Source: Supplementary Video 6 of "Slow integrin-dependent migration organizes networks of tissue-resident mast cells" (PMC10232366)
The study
The authors ask whether and how integrin adhesion receptors affect the shape, movement and positioning of mast cells, using mouse skin and cultured primary mouse mast cells. They delete talin-1 (Tln1), a protein that binds integrin tails, is needed for integrin activation and couples integrins to actin.

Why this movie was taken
It follows cells for days in a 3D gel used as an in vitro mimic of the dermal interstitial space. Bone marrow-derived mast cells from control (WT) or mast cell-specific Tln1 knockout mice were embedded in Matrigel with KIT ligand (SCF). Imaging is phase contrast brightfield, with no fluorescent marker. After a title card, the WT part comes first, with some cells and their descendants tracked; the second part is labelled Tln1−/−. A clock is printed and reads 60:00:00 (60 h) at the end of the Tln1−/− part. The caption says 60 h; the title card says 4 days. Frame interval and scale are not given.

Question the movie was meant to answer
How do WT and Tln1−/− mast cells behave and become distributed in a 3D gel over several days?

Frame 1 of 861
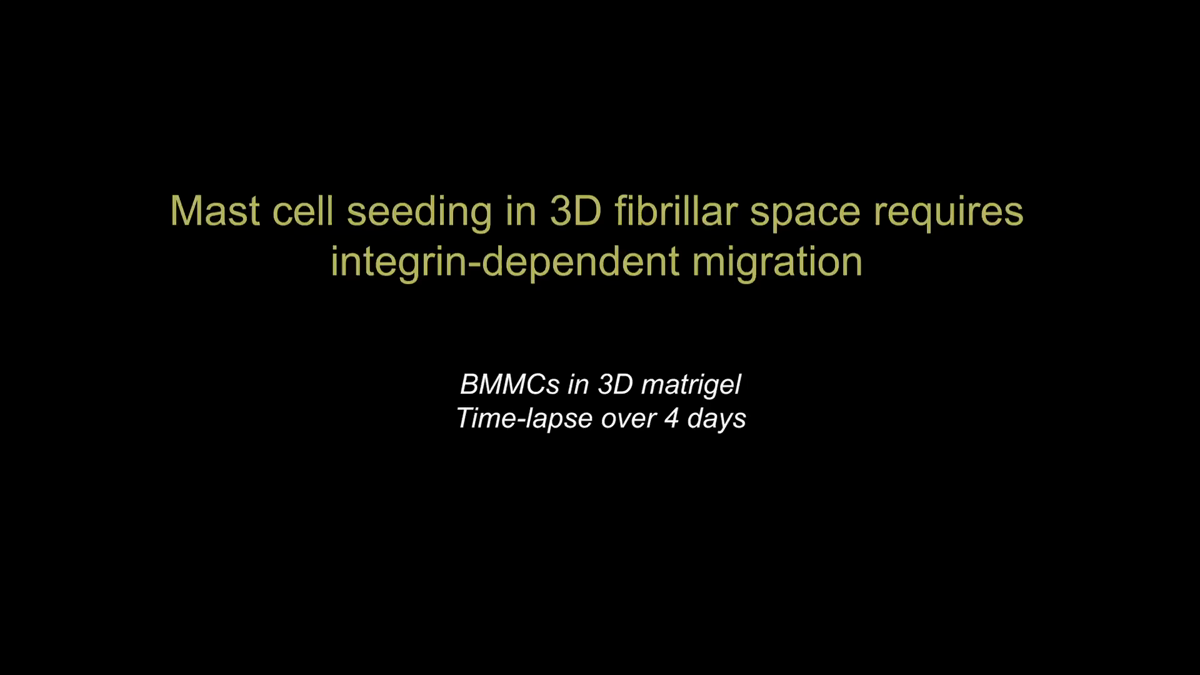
Mast cells are long-lived tissue immune cells that settle between the collagen fibres and vessels of the skin. Here, bone marrow-derived mast cells are embedded in Matrigel, a basement membrane gel rich in laminin and collagen IV that stands in for the dermal interstitium. SCF in the gel activates KIT, which in mast cells generally supports survival and division and can also stimulate movement. To pull on matrix, a cell needs integrins in their active, ligand-binding state; talin-1 binds the integrin tail, helps switch the receptor on and links it to actin, so that actin flow and myosin contraction become traction. Many leukocytes, such as dendritic cells and neutrophils, can instead cross 3D matrices without integrins by squeezing and flowing, so a need for talin cannot be assumed in mast cells.

Comparing WT with Tln1−/− cells tests that need. Over days, division and migration together should set the distribution: daughters that crawl apart would spread through the gel, while daughters that cannot would probably pile up as clones.

No cells are visible yet, only a title card, so the starting state is unknown. Its statement that seeding requires integrin-dependent migration is the authors' conclusion, which the movie still has to support.

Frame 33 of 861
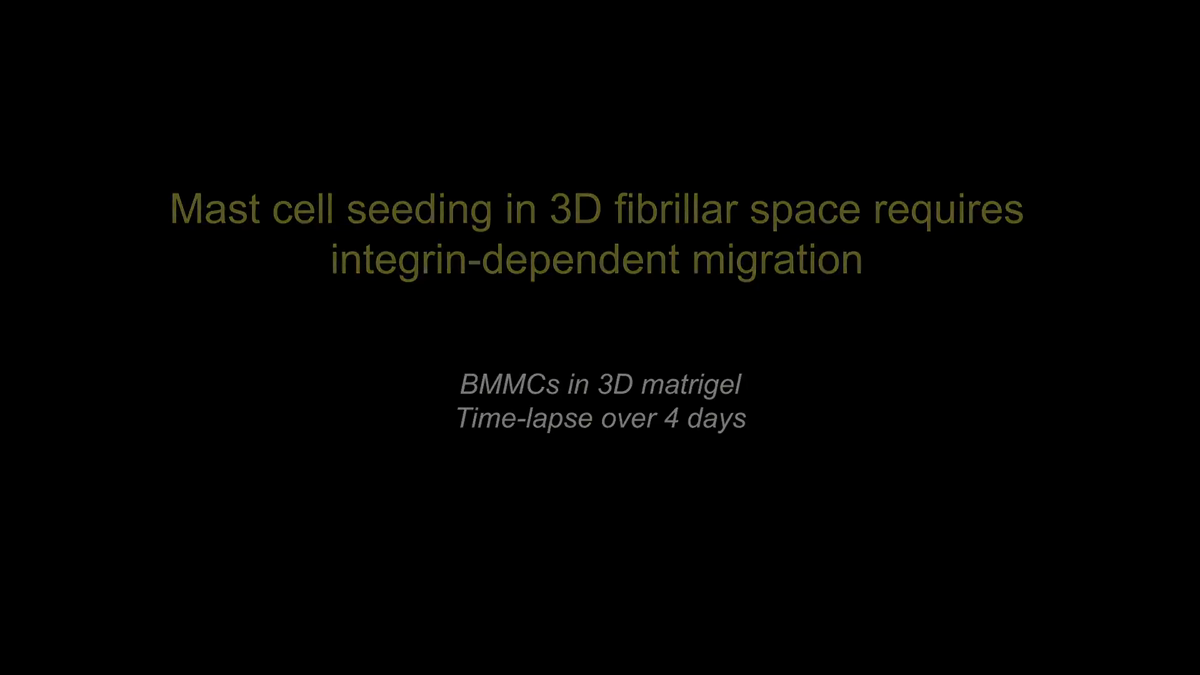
The mast cells have still not come into view: only the title card fades out here, so this interval says nothing yet about their shape, division or movement, and no culture time can be assigned to it. The WT cells should come next, and their starting spacing will matter, because a later clump can be read as a clone only if its founder began alone, and spreading can be credited to migration only if daughters are followed away from their birthplace. Cell number and cell dispersal also need to be judged separately, since SCF acting through KIT could drive division even in cells that cannot grip the matrix.

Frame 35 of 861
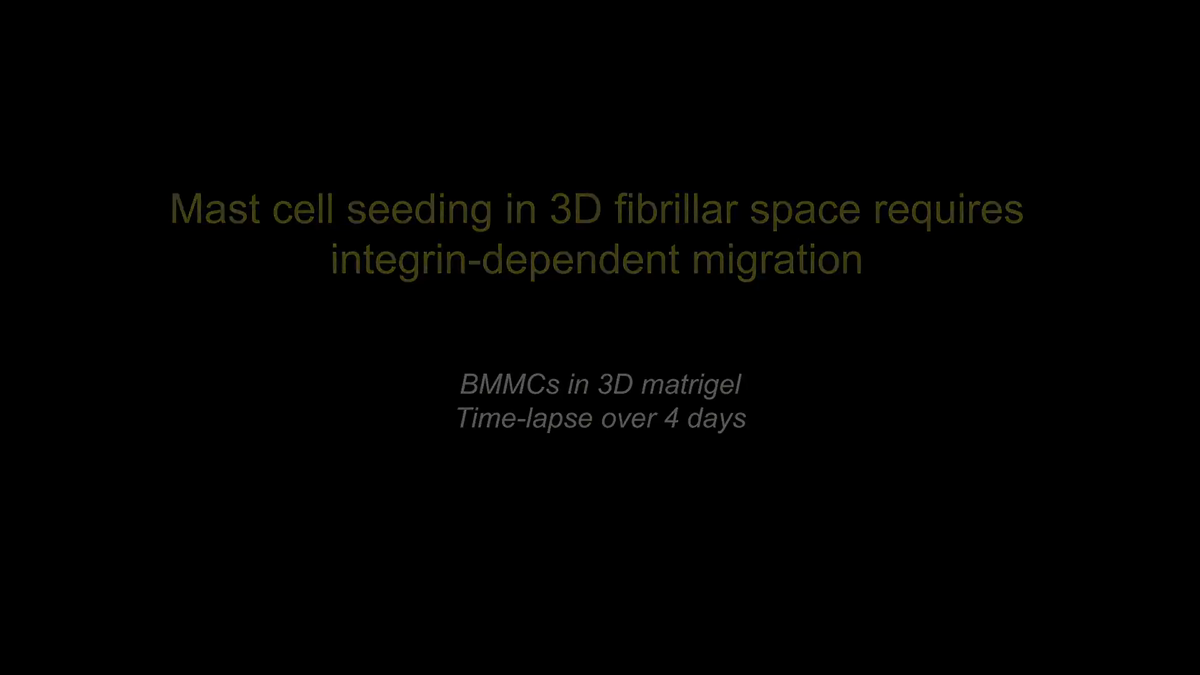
The mast cells remain out of view, because the title card is still fading, so these two frames add no evidence about how WT or Tln1−/− cells behave and no culture time passes in them. The dimming belongs to the edit and reports nothing about the gel or the cells.

Once the WT cells appear, their shape will be the first useful clue. A mast cell that grips the matrix through talin-linked integrins would probably be elongated or send out protrusions and shift its whole body, whereas one without that link might stay round, or might still push out protrusions driven by actin alone without gaining ground. Displacement of the cell body, rather than protrusion by itself, will therefore be the better test of traction.

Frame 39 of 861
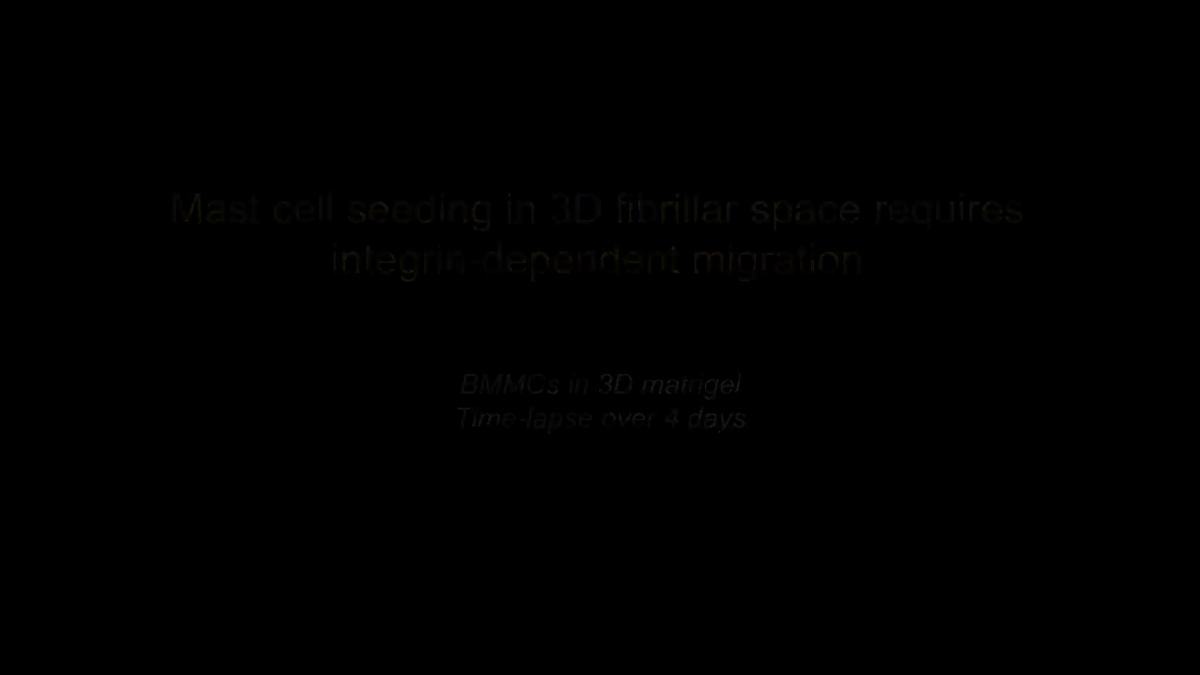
No mast cell is visible yet: the title card has faded almost to black, so this interval adds nothing about WT or Tln1−/− behaviour, and the starting spacing and shape of the cells are still unknown.

One point about the gel will matter when the cells appear. The card calls the setting a "3D fibrillar space", but Matrigel is mainly a fine laminin and collagen IV meshwork, unlike the thick collagen I bundles of the dermis. Its pores are generally much smaller than a cell, so a mast cell inside it probably has to pull on, deform or digest the matrix to advance. That may make the gel a harsher test of integrin traction than looser tissue, where leukocytes can squeeze through existing gaps. If Tln1−/− cells stay put here, the result would apply first to this kind of matrix.

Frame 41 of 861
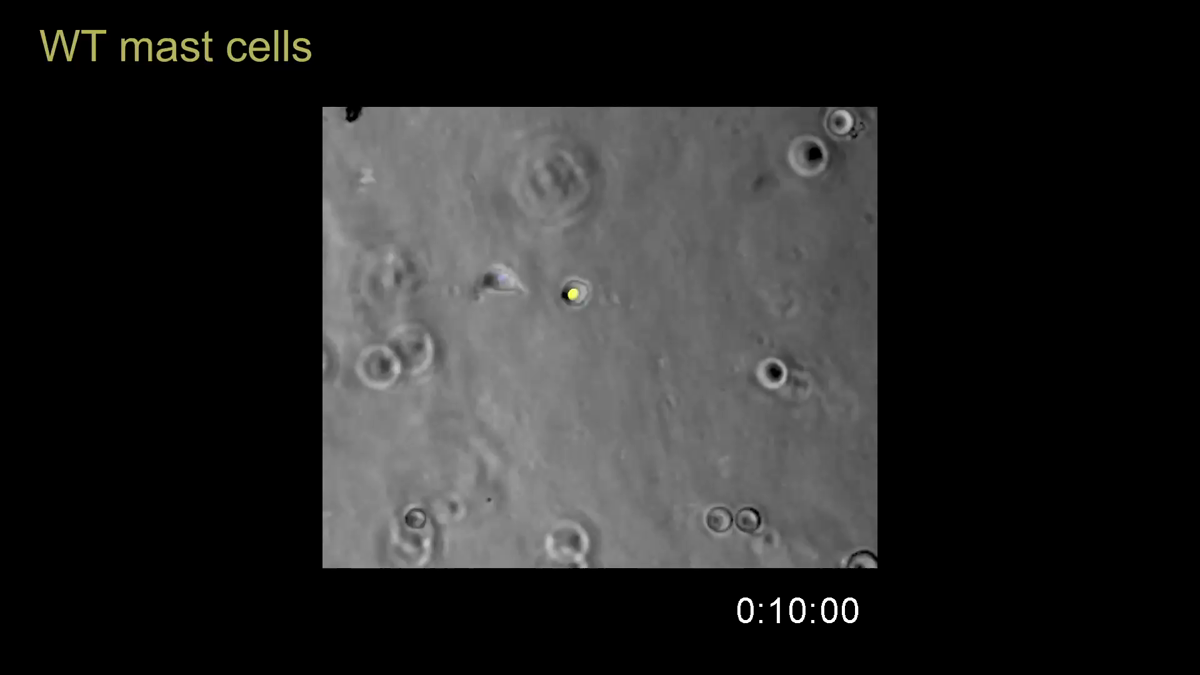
The WT mast cells now come into view, sparse and mostly single at 10 min on the clock, which gives the starting spacing that the earlier notes lacked. Several are blurred into rings because they lie above or below the focal plane, so the cells are spread through the depth of the gel, and two that overlap here need not touch.

Most cells are round, as expected of cells grown in suspension that have not yet gripped the matrix, though rounding could also mean division or poor health. One of the two marked cells is already spread and angular, drawn out to a tapered tip on either side of its base. This probably reflects actin-driven protrusion with some anchorage to laminin or other ligands, but shape alone does not prove traction, and no displacement can be judged yet. Its marked neighbour is rounder and only a few cell widths away, so their descendants may mix and will need tracking. The few close pairs could be sisters or chance neighbours.

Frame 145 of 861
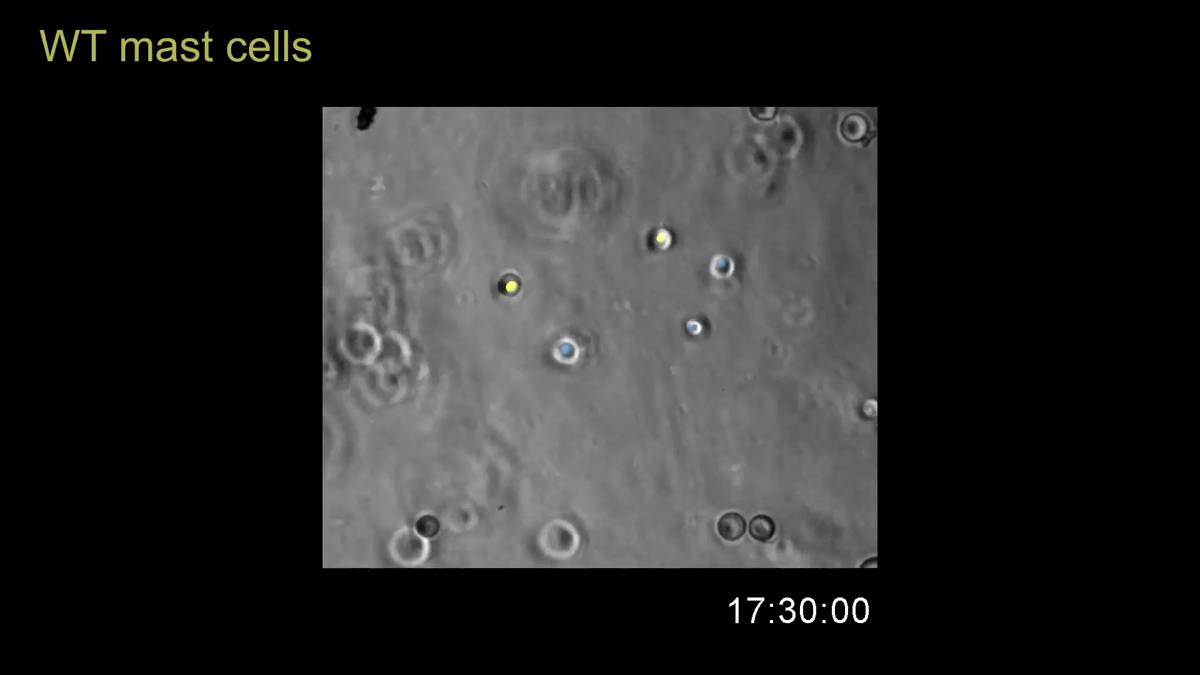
The two tracked WT founders divide, and their descendants disperse instead of building a clone where they were born. One founder divides at 0:50; the other first draws in its processes, rounds up and divides at 1:10. By 1:30 one of its daughters has spread into a star with several long processes, and by 2:10 it has withdrawn them and shifted about one and a half cell diameters, which looks like extending, gripping, pulling and releasing. One daughter divides again at about 15:10, so by 17:30 one lineage has two cells and the other three, the farthest about ten cell diameters apart. The close pair shifts only slightly with the whole field, so gel flow cannot explain the spread; these cells move themselves.

The paths wander: cells of the two lineages meet, stay side by side from about 11:10 to 13:30, then part, so contact does not hold them together. Integrin-talin traction would fit but is untested without the knockout. WT behaviour is not uniform either: one untracked round cell becomes ragged after 5:10 and crawls off toward the edge, whereas several others never leave their place and may be quiescent or dying, and an out-of-focus group is enlarging.

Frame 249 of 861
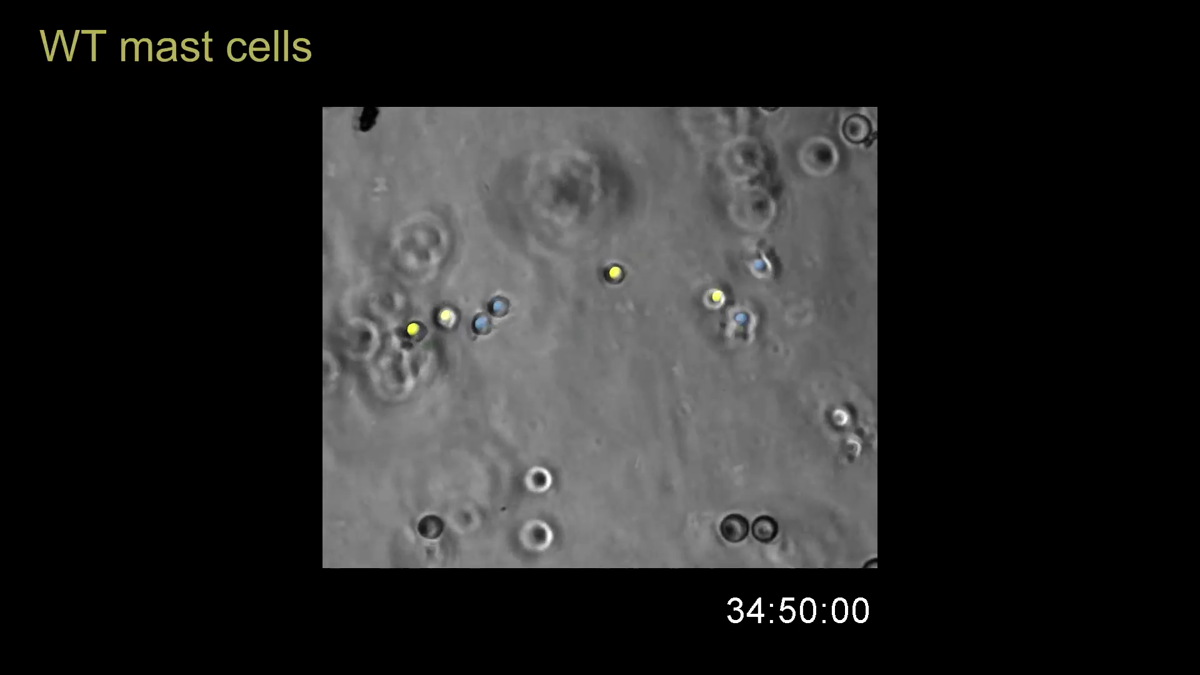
The WT mast cells complete a second round of division and keep separating, so the two founders have now produced four tracked descendants each. Five tracked cells become seven at 21:30, when a daughter of each lineage divides, and eight at 26:10, then stay at eight. Counted from the births at 0:50 and 1:10, the four cycles last about 14, 20, 21 and 25 h, so division is probably sustained by SCF-KIT signalling but is not synchronous. An untracked round cell also divides at about 26 h and its two daughters part.

New daughters do not stay joined: two cells of one lineage touch at 26:10 and stand apart by 28:50. The migration is not steadily outward, though. Two cells of the other lineage are about ten diameters apart at 28:50, yet side by side again at 34:50, which looks like wandering with transient contact rather than repulsion. Several cells repeatedly become ragged, and at 30:50 one is stretched into a spindle more than three diameters long, consistent with cycles of gripping and release. The still round pair barely moves or divides, arguing against gel flow, while the out-of-focus groups show that WT cells are not evenly dispersed everywhere.

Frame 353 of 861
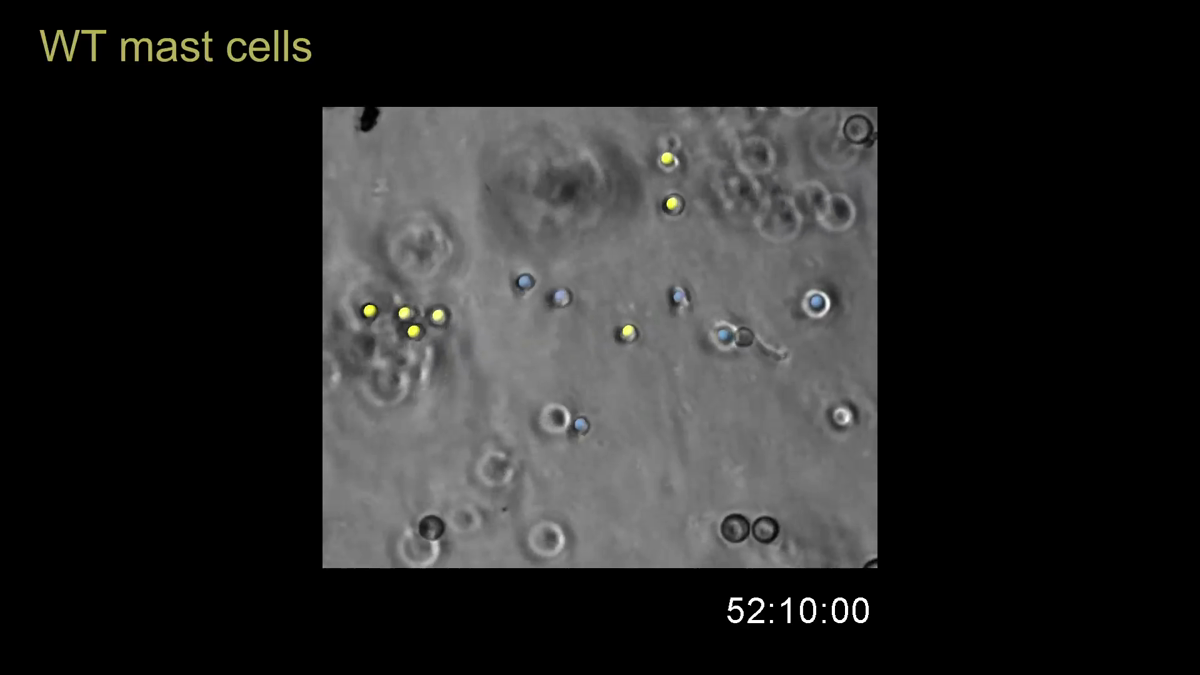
The WT lineages go through a third round of division and many daughters crawl apart, so growth again spreads through the gel rather than forming one clone per founder. The eight tracked cells still number eight at 42:10, then reach eleven by 43:30 and thirteen by 45:50, after cycles of about 16 to 24 h. The round is incomplete: three of the eight do not divide, including two rounded, brighter-edged cells of one lineage.

A sister pair born at 43:30 is several diameters apart by 46:10, and one of the two crosses to a relative by 46:50. The other travels away and then returns by 52:10, again suggesting wandering. Dispersal is uneven, however: four relatives stay near an enlarging out-of-focus group, so WT cells can also linger together.

An untracked cell shows how the body may be moved. From 49:10 it is round at the end of a long thin strand that reaches to a tracked cell; at 51:30 its body has arrived there, and by 51:50 a new strand extends back the other way. The body follows the strand, so this is probably a leading protrusion that anchors and pulls, after which the cell reverses its polarity. The static pair still argues against gel flow.

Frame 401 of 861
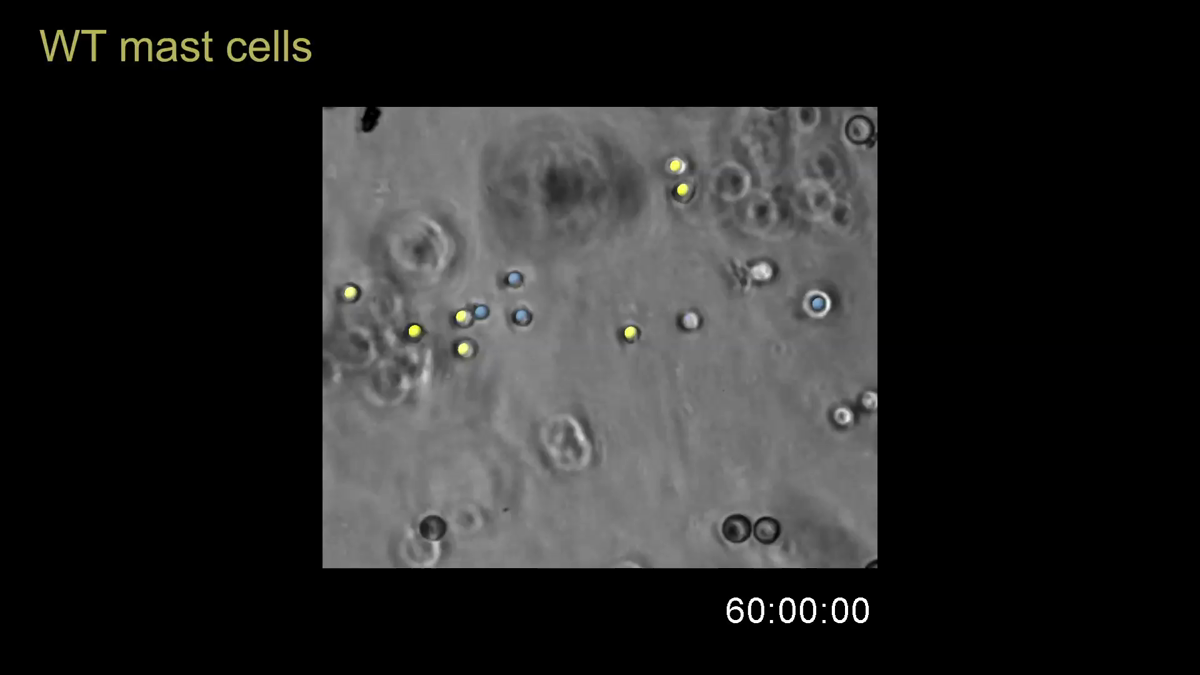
The WT mast cells spend these last 8 h migrating rather than dividing, and finish as two intermingled lineages instead of two clones. The 13 tracked cells can still be accounted for: 11 carry clear markers, and two cells of one lineage seem only to lose theirs. The lack of a new division fits cycles of 16 to 24 h, since the last births were only 14 to 18 h before the end.

The four relatives beside the out-of-focus group now spread out, so their lingering was temporary. One cell of the other lineage crosses about five diameters of gel between 56 and 60 h and ends against one of them, and a sister makes a round trip of a few diameters between about 55:30 and 57:10. Others hardly move, so motility varies among sister lineages.

The untracked cell with the long strand detaches from its neighbour and again advances strand-first, with the tip moving ahead of the body, toward the edge of the field. That supports an anchored leading protrusion that extends, grips and pulls. Whether talin supplies the grip awaits the knockout.

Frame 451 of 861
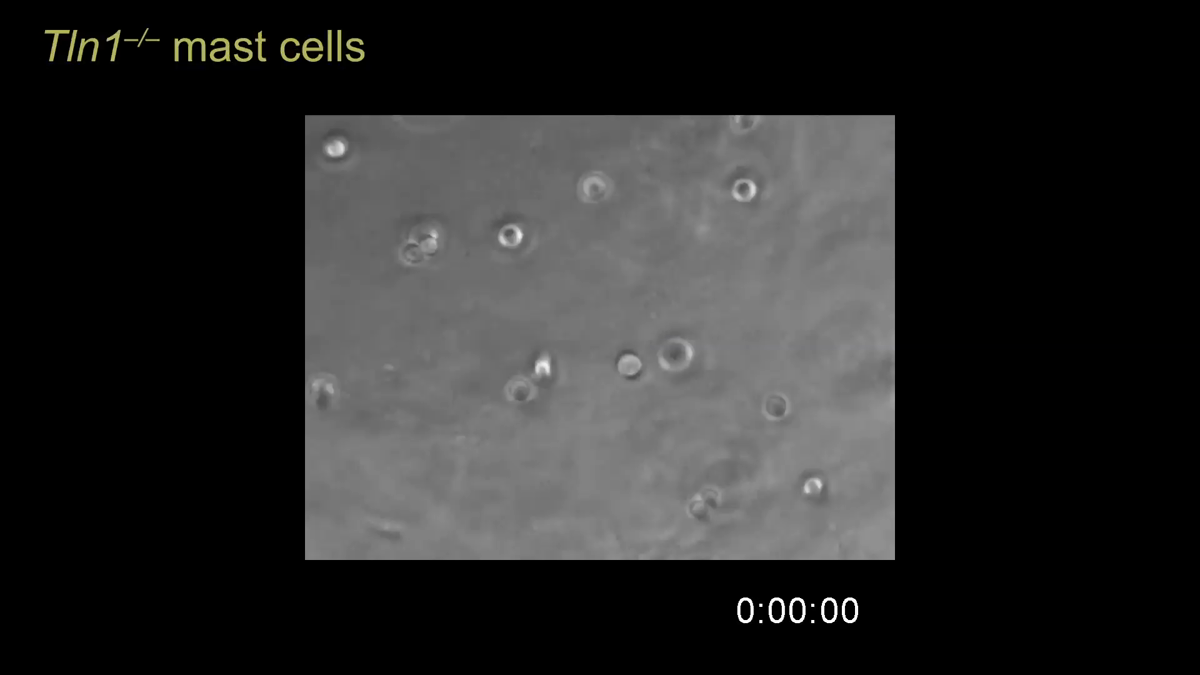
The Tln1−/− mast cells now come into view at 0:00, sparse and mostly single, so the knockout starts from a spacing broadly like that of WT. The WT culture only holds at 60 h beforehand, adding no behaviour. Most knockout cells are round, but so were most WT cells at 10 min, so rounding is not yet a talin phenotype. One cell tapers to a narrow tip beside a round neighbour; it may be polarising through actin alone, which needs no integrin grip, although focus could exaggerate this shape.

A cluster of about three cells and a close pair already exist, so these cannot later count as clones of one founder born in the gel; the isolated cells make the cleaner test. None is marked, so lineages must be inferred from position. If talin-linked traction separates daughters, these singles should divide yet stay clumped; if squeezing suffices, they should still scatter.

